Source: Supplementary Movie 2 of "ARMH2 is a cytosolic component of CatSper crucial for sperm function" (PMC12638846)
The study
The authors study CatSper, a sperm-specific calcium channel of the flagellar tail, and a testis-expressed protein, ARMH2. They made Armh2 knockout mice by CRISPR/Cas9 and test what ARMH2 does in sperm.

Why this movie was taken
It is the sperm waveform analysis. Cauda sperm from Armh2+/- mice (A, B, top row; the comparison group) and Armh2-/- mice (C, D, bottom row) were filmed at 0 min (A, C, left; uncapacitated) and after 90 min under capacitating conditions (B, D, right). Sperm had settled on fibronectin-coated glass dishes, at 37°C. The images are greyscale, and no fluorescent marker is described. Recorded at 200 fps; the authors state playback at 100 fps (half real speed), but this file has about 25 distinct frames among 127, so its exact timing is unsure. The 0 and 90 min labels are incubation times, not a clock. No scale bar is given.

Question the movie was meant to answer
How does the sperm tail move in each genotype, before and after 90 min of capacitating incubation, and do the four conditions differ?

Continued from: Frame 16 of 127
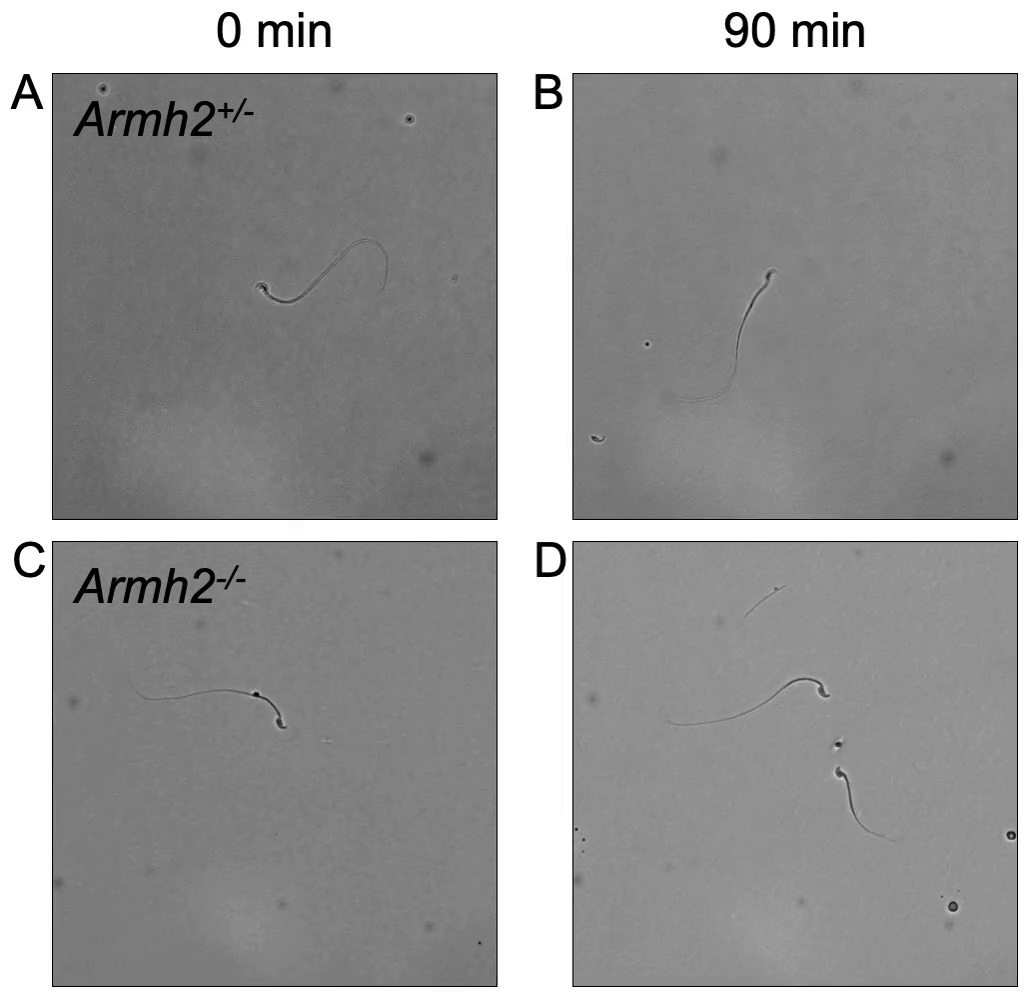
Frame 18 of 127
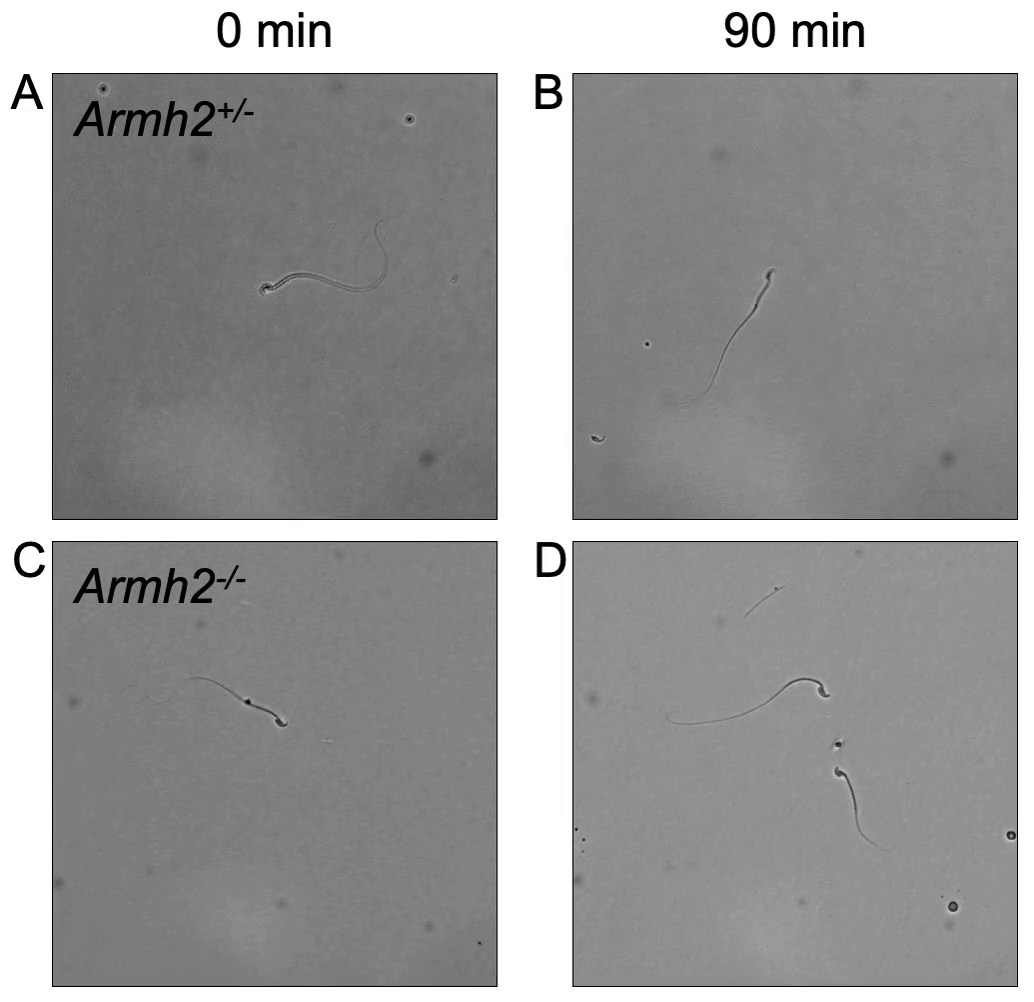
Both uncapacitated tails switch their proximal bend within about one step, so dynein activity again alternates sides of the axoneme with or without ARMH2. In the heterozygote, the midpiece straightens and then arches as its former trough travels out to turn the distal tail upward. In the knockout, the midpiece holds its arch, then flattens and dips slightly; the droplet drops while the arch moves into the principal piece.

At 90 min, the heterozygote's distal bend is nearly at its tip, and a slight bend of the same sense appears near the end of the midpiece. This is probably the start of the next cycle, putting one capacitated beat at over twice as many frames as an uncapacitated one. The motile knockout, by contrast, hooks its tip up and opens it out again in two steps while its proximal tail changes little. Its neighbour's extreme tip may curl slightly, so "immotile" could be too strong, but the rest stays fixed.

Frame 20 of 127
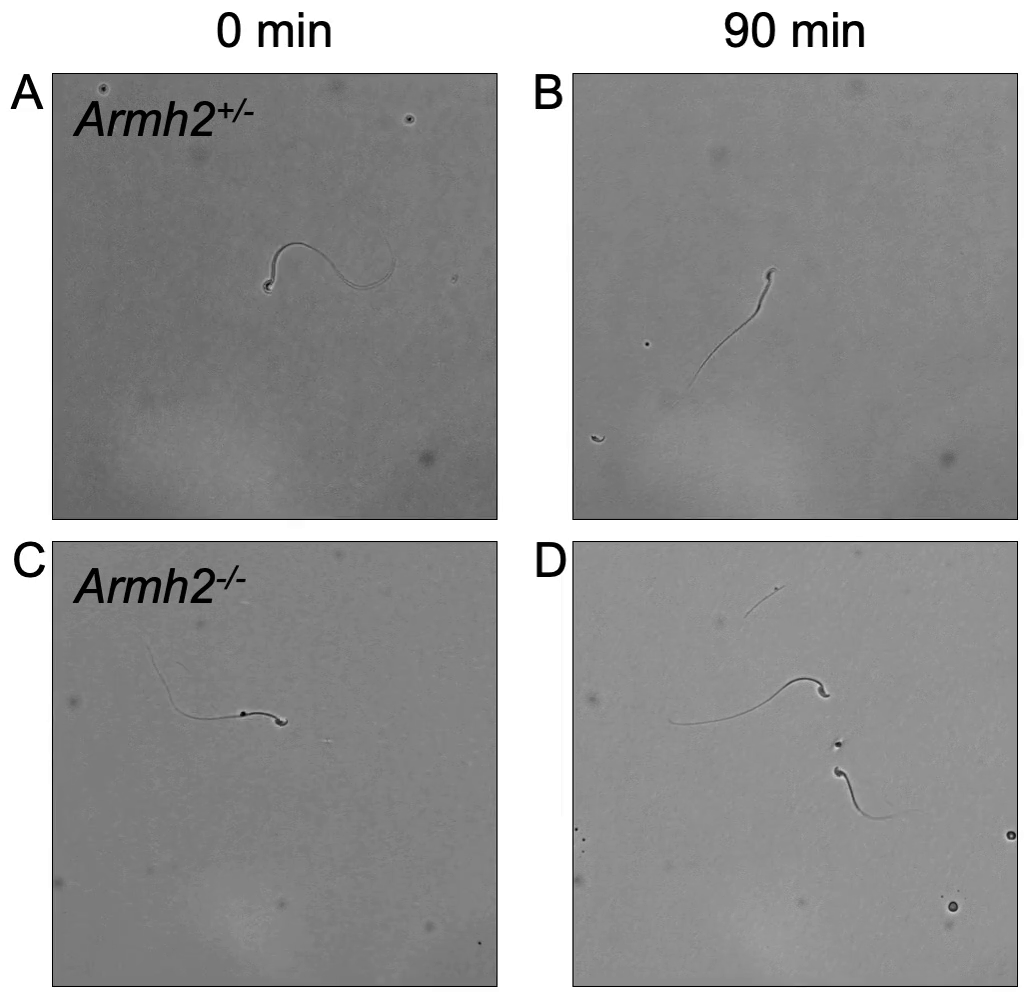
The capacitated heterozygote finishes one beat and starts the next. Its distal bend leaves the tip, the hook opens out, and a flexure in the same direction re-forms near the end of the midpiece, close to its shape at frame 5. One cycle therefore takes about 15 frames, against seven in the uncapacitated heterozygote. Its proximal bending has gone about equally far each way over that cycle, and less far than at 0 min. The slowing fits hyperactivation, but the depth and one-sidedness expected of it are not seen in this view, and CatSper is not tested here.

The motile capacitated knockout swings its proximal tail sideways by about 40 degrees and back within two frames, its distal tail briefly lost to speed or focus, then ends with a strong bend. The midpiece stays straight through the swing, so it pivots at the head, quickly, without the heterozygote's slow build-up. Its neighbour at most twitches its tip.

Both uncapacitated tails propagate normally. The heterozygote's midpiece arch deepens as its trough nears the tip; the knockout's arch runs distally, a trough follows past the droplet, and the midpiece arches again.

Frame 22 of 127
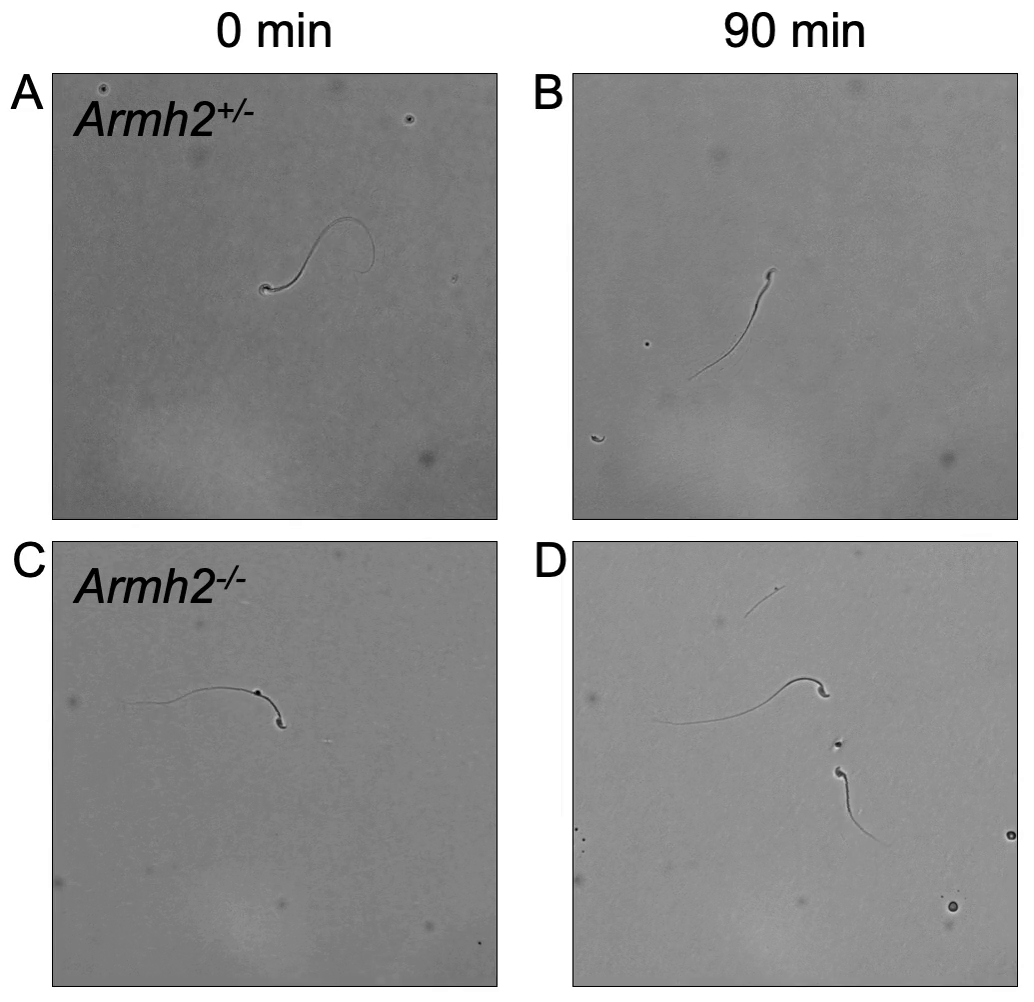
The capacitated heterozygote sends its re-formed bend into the principal piece, so its slow cycle is repeating. The sharp flexure at the end of the midpiece eases into a broader bend farther out while the previous cycle's opposite curve leaves the tip, as it did between frames 5 and 8. This supports my estimate of about 15 frames per beat and suggests the slow pace is sustained, as expected of hyperactivation.

The motile capacitated knockout moves faster. Its mid-tail bend reaches the tip as a hook in one step, then a shallower bend of the same sense appears nearer the head. The proximal tail changes angle without clearly reversing, so pivoting at the head could account for part of the swing. Its neighbour's tip shifts slightly while the rest stays fixed.

Both uncapacitated tails keep their quick rhythm. The heterozygote's midpiece arch becomes a deep distal hook above a new trough, and the knockout's arch deepens past the droplet as its trough nears the tip.

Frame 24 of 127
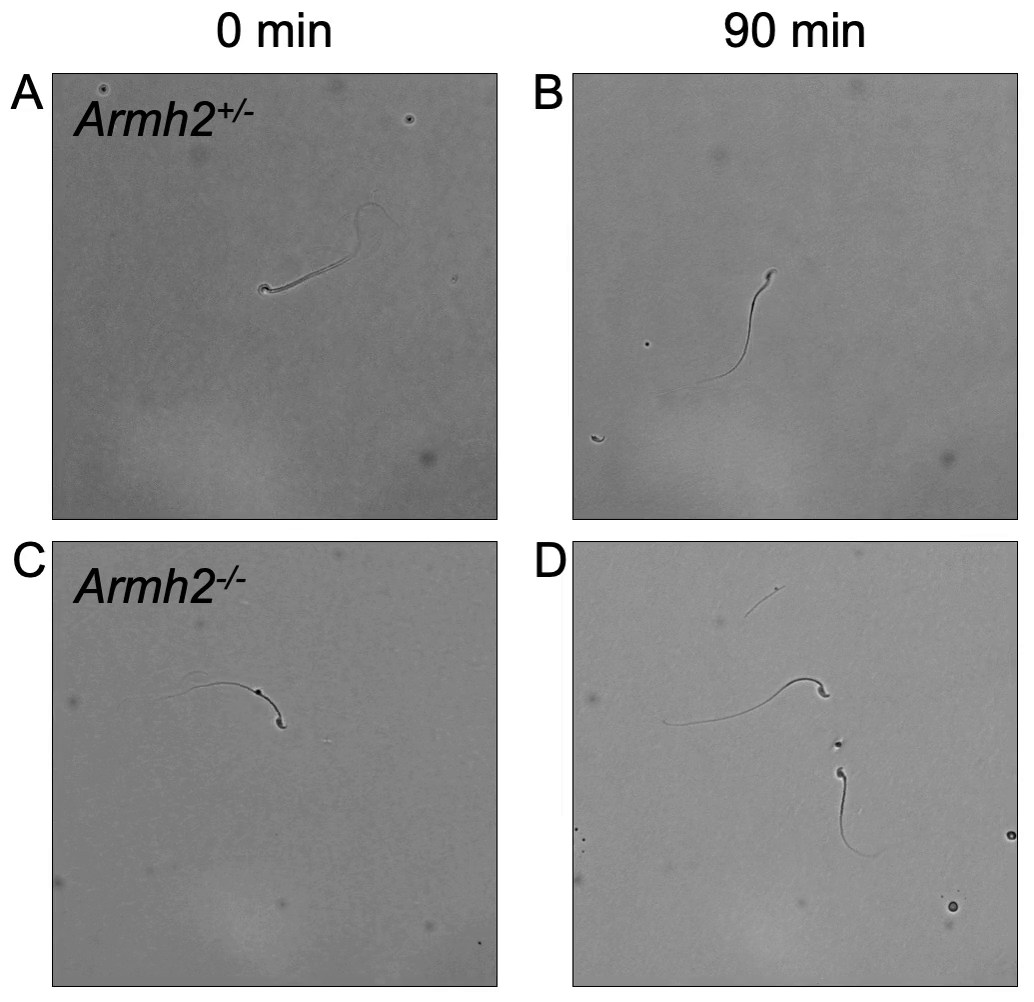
The capacitated heterozygote's second slow beat follows the path of the first: its bend moves past the straightened midpiece and sharpens in the distal principal piece, while an opposite curve forms just behind the head, much as around frames 10 to 13. This supports a regular cycle of about 15 frames rather than a one-off slowing.

The motile capacitated knockout also sends a bend outward. The bend passes quickly into the distal tail, then a broader bend of the same sense fills the principal piece in the next step, with the midpiece nearly straight. Its recent bends share one sense, whereas the heterozygote's proximal bends alternate. The knockout cell is thus the more one-sided of the two, opposite to what lost hyperactivation alone would predict, so pace separates these single cells in the expected direction but asymmetry does not. Its neighbour's tip curls slightly on a fixed tail, from weak distal activity or fluid stirred by the beating cell.

At 0 min, the heterozygote's trough leaves the midpiece, which straightens within one step as the old hook nears the tip. The knockout's midpiece stays arched while its trough runs off distally.

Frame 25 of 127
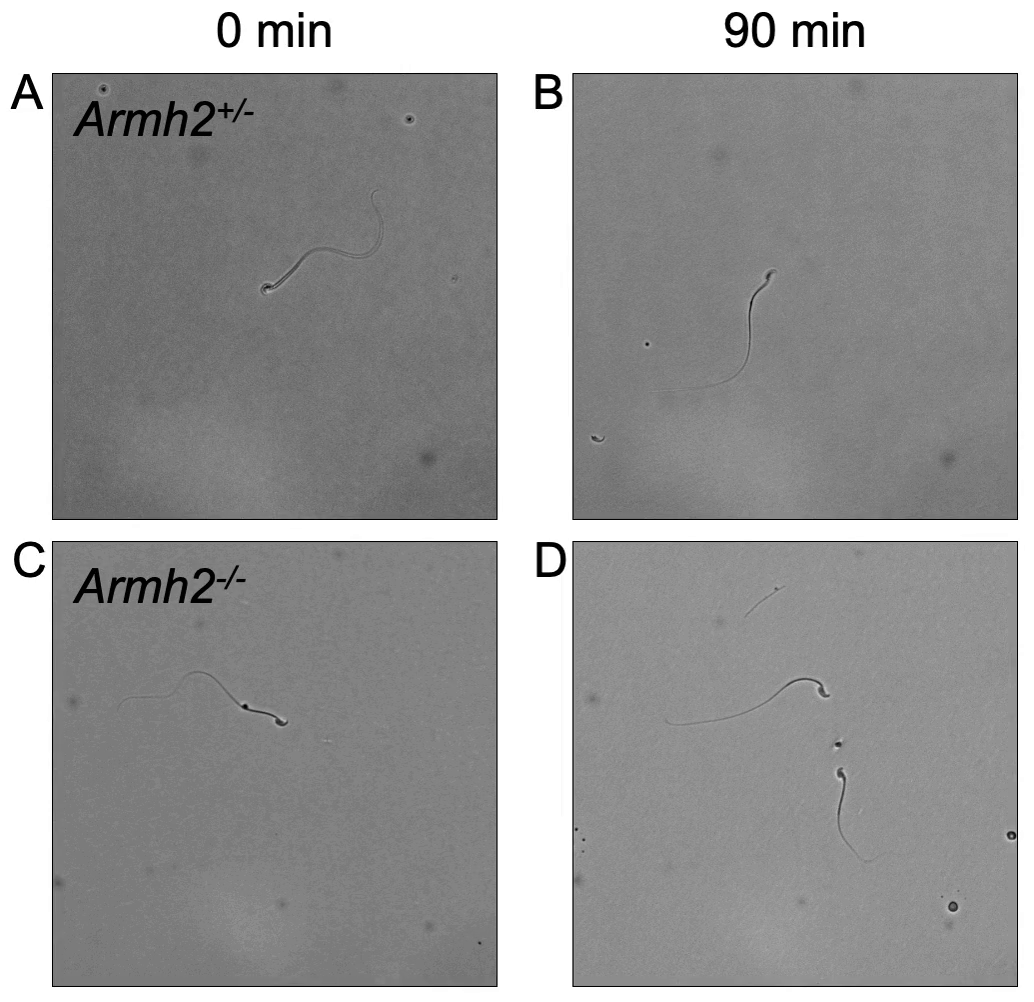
Both uncapacitated tails start a new half-beat within this single step, so dynein activity switches sides of the axoneme just as abruptly with or without ARMH2. In the heterozygote, the straightened midpiece leads into a new arch, the former trough shifts into the distal principal piece, and the old hook has almost run off the tip. In the knockout, the midpiece arch moves into the principal piece while the droplet drops into a shallow trough and the head pivots with it, leaving several alternating bends along one tail.

At 90 min, the heterozygote continues its slow beat: the opposite curve behind its head tightens while the deep distal bend turns the tail further sideways. The motile knockout also changes only modestly, spreading its mid-tail bend and turning its tip upward. Its pace is therefore uneven, and this step does not add to the contrast in speed. Its neighbour stays fixed apart from a slight tip curl.

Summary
Each sperm tail is driven by axonemal dyneins, which slide microtubule doublets and switch sides to send alternating bends from base to tip. From other work, CatSper calcium entry during capacitation makes these bends more asymmetric (PMC2729922), and hyperactivated beats are generally deeper and slower (PMC4448887). At 0 min, the heterozygote and the knockout both propagate alternating bends, with cycles of about seven and five to six frames, so basal beating does not need ARMH2. After 90 min, the heterozygote beats slowly. A flexure near the end of the midpiece (frames 5 to 6) travels outward, becomes a bend of nearly a right angle in the distal tail by frame 13, and re-forms by frame 20, giving about 15 frames per cycle; by frame 25 the sequence is repeating. Its bends are shallower than at 0 min and alternate about evenly. The motile capacitated knockout sperm instead moves quickly: strong, mostly same-sense bends cross its principal piece while its midpiece stays nearly straight, and its tail turns about a right angle round the held head from frame 1 to 25. Its neighbour stays almost rigid. Motion ends at frame 25; the rest of the file holds that image. Seven frames per beat at 200 frames per second would be near 29 Hz, against about 7 Hz for tethered mouse sperm elsewhere (PMC8159377), so the file probably skips recorded frames and only ratios are safe.

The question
The movie answers partly. At 0 min the two genotypes look alike: both alternate bends at a broadly similar pace (frames 1 to 25). At 90 min they differ. The heterozygote makes a slow, repeating beat, about half its 0 min pace (frames 6, 13, 20 and 25). The motile knockout makes quicker changes without that slow build-up (frames 1, 6, 13 and 20), its bend seeming to return every two to three frames, too near the sampling limit to resolve. A second knockout sperm is essentially immotile. The slowing is compatible with hyperactivation failing only without ARMH2, but depth and asymmetry do not support it here: the knockout's bends are deeper and more one-sided than the capacitated heterozygote's. Each condition shows only one beating cell, in projection, and the 0 and 90 min cells are probably different. CatSper activity is not measured. The paper's other movie shows CatSper1 in continuous double rows in wild type but broken single rows in the knockout, so altered rather than absent CatSper is a plausible link.

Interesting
1. The motile capacitated knockout sperm turns through about a right angle round its head by frame 25 on a nearly straight midpiece, and the uncapacitated heterozygote also pivots, whereas the capacitated heterozygote hardly does. This could reflect a biased beat, which rotates tethered human sperm (PMC5680276), or looser adhesion. Sperm lacking CatSperζ also have fragmented CatSper rows and a rigid proximal tail (PMC5362262), so a stiff midpiece may share that cause; this is a guess from one cell. Tracking head angle and tail curvature in many cells, on different coatings, would separate these.

2. The rigid capacitated knockout sperm holds a strong bend behind its head throughout. It might have lost ATP, be dead, or have dyneins locked on one side. I am confident it is nearly still, but cannot link that to genotype. Viability dye, ATP assays and counts of immotile cells per genotype would test this.

3. The capacitated heterozygote's flexure re-forms near the end of the midpiece (frames 6 and 20), as if slow bends start where mitochondrial sheath gives way to fibrous sheath. Stiffness or local calcium could set that site; this is a guess from one cell. Calcium imaging alongside curvature mapping, with and without CatSper block, would test it.

